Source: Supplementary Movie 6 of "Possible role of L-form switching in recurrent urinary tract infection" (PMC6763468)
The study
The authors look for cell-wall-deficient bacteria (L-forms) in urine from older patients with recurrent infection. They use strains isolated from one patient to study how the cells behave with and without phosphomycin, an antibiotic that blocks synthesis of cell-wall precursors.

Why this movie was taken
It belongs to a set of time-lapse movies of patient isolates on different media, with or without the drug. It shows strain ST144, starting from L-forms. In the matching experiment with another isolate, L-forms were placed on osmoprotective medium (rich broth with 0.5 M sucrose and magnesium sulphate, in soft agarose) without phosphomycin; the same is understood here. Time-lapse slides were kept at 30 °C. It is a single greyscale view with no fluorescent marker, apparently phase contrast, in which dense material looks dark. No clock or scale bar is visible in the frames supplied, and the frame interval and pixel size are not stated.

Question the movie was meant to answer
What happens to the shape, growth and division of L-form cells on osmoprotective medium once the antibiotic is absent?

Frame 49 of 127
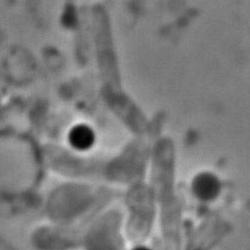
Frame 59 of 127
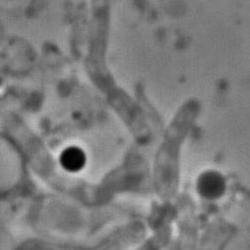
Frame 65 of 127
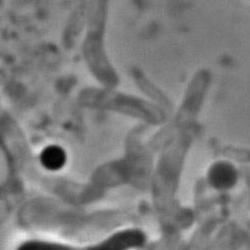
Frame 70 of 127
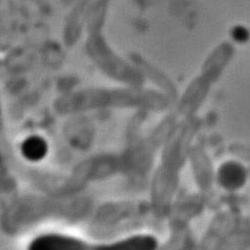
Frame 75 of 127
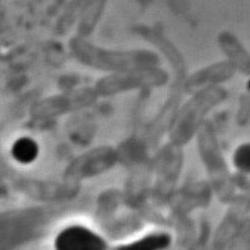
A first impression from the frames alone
Abrupt cytoplasmic condensation in an elongated cell, a possible non-lytic end state in sucrose. The lobed cell is moderately dense at frame 59 and intensely phase-dark with a strong halo at frame 62, while nearby cells keep their contrast. It stays dark to about frame 98 without clear growth. Wall-deficient cells are usually expected to fail by bursting. In 0.5 M sucrose, loss of ions or membrane energisation could instead draw water out and collapse the cytoplasm. That would link this event to the very dense, inert bodies present from frame 1, including the flat-sided one with a paler centre.

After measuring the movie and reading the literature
Some wall-less bacteria abruptly darken without bursting
In sugar-protected medium a wall-deficient E. coli cell turned from grey to very dark within a few movie frames without bursting; its volume could not be measured, but three cells measured in a companion movie darkened with some loss of visible area, and one of those three later partly recovered, so this is not always an end state.

The tests that would establish collapse are missing. The cell is cut by the frame edge, so its volume cannot be measured, and no dye or dry-mass image exists. Neither of two Movie 6 events shows shrinkage.

A wall-deficient bacterium with a failing membrane is expected to burst. The first reader proposed that this one instead lost water. The darkening itself is real in this one cell. At frame 59 it is grey with a sharp right tip; over 60-61 it darkens steeply and gains a halo, deepening until about 64-66, while the tip outline persists. The lobe minimum falls from 94 to 36. A neighbouring cell, image mean, reference ball and focus measure stay nearly steady, so a global artefact is unlikely, as is replacement by another cell. The body is not inert: it necks, becomes two by about frame 90 and leaves the field by about 100. A second candidate, a black sphere at frame 32, may be a focus change or swap.

Movie 4 shows the same strain with phosphomycin present. Three cells, selected because they darkened, all show a net area loss, of 40%, 23% and 12%. Each comes with a complication. The first was already losing area before darkening, and a process disappeared; the second first grew in area as it darkened; the third then paled and re-expanded by frame 106. So 2 of 3 stayed dark and 1 of 3 reversed. This weakens the word 'end state': condensation may be temporary. Fixed-threshold areas are also affected by the changing halo. Without osmoprotection, Movie 5 cells become mainly pale ghosts. Absence in Movies 1 and 3 is weakly tested.

The best account is condensation by water loss, at about even odds; rounding up of a flattened cell is the main rival, since it could also reduce projected area. Ion loss, loss of energisation, and death are untested. The link to the dense bodies at frame 1 is likeness only.

The source passages, Fig. 4 and Supplementary Information that I checked do not describe this. Phase-dark condensation after membrane damage is known in walled E. coli given other antibiotics, and hypertonic wall-deficient E. coli have been filmed failing by lysis. What remains new is a possible version in wall-deficient cells, in a handful of cells, at least once reversible. Dry mass and volume with a membrane dye, then a recovery test, would decide it.

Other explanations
1. The cell rounds up or thickens out of a flattened state, increasing optical path without net water loss (about 30%). For: no narrowing in Movie 6, left lobe rises and rounds at 60-61, frame 32 sphere has an unchanged radius; projected area can fall by rounding, so Movie 4 does not exclude it. Against: two Movie 4 cells are angular or spiky when dark.
2. A different dense cell moved in (about 10% for 59-65; about 40% for the frame 32 sphere). For: edge position, left lobe rising about 20 px. Against: the same tip contour is sharp and grey at 59 and darkens progressively.
3. Focus, exposure, display or splice artefact (about 3%). Against: stable mean, neighbour, reference ball, focus metric; frame differences at 59-65 are not among the largest.
4. Lysis (about 2%). Against: contrast rises and the body persists tens of frames.
Unassigned, about 5%. The link to dense bodies present from frame 1 rests on likeness only; their origin is not filmed.

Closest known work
Nearest: PMC8055701 (Wong 2021, opened, passages): in walled E. coli, aminoglycosides and fluoroquinolones cause cytoplasmic condensation through membrane damage and outflow; phase-dark compacted cytoplasm, lower turgor, about 90% later lyse; ampicillin gave bulging and lysis. Same: compaction to phase-dark cytoplasm. Differs: walled cells, other drugs, portions become phase-light. Left as new: a whole-cell darkening in wall-deficient E. coli in sucrose, with one reversal, in few cells and without a mechanism.
PMC7991099 (Chikada 2021, opened, passages): wall-deficient E. coli filmed in hypertonic medium; failure reported as lysis; no dark collapse in the passages read.
PMC3869158 (opened, passages): hypo-osmotically shocked cells may leak GFP yet stay phase dark; no darkening, walled.
PMC9603335 and PMC10110866, opened, passages: L-form papers, no such event found. PMC8372035, PMC7264237, PMC8692008: search results only.

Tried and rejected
Corrected from my first version: I had dismissed the third Movie 4 box (frames 76-160) as switching cells. It does at 76, 112 and 154, but at 88-106 the centroid stays at (77-81, 84-87), so it is one cell and its reversal counts against an end state. New-dark-object detection: found frame 32, but most Movie 3 hits come from frame jumps, so counts were not used. Movie 6 area before and after darkening: not measurable, cell cut by edge. Radial profiles of the sphere: no shrinkage. Contrast times area in the upper Movie 4 cell rose from 110011 at frame 45 to 176646 at 50; phase contrast is nonlinear, so this neither proves nor excludes conserved dry mass. Recovery of a dense cell in Movie 7, frames 110-118, was seen but not measured. No further test could be run within the call limit.

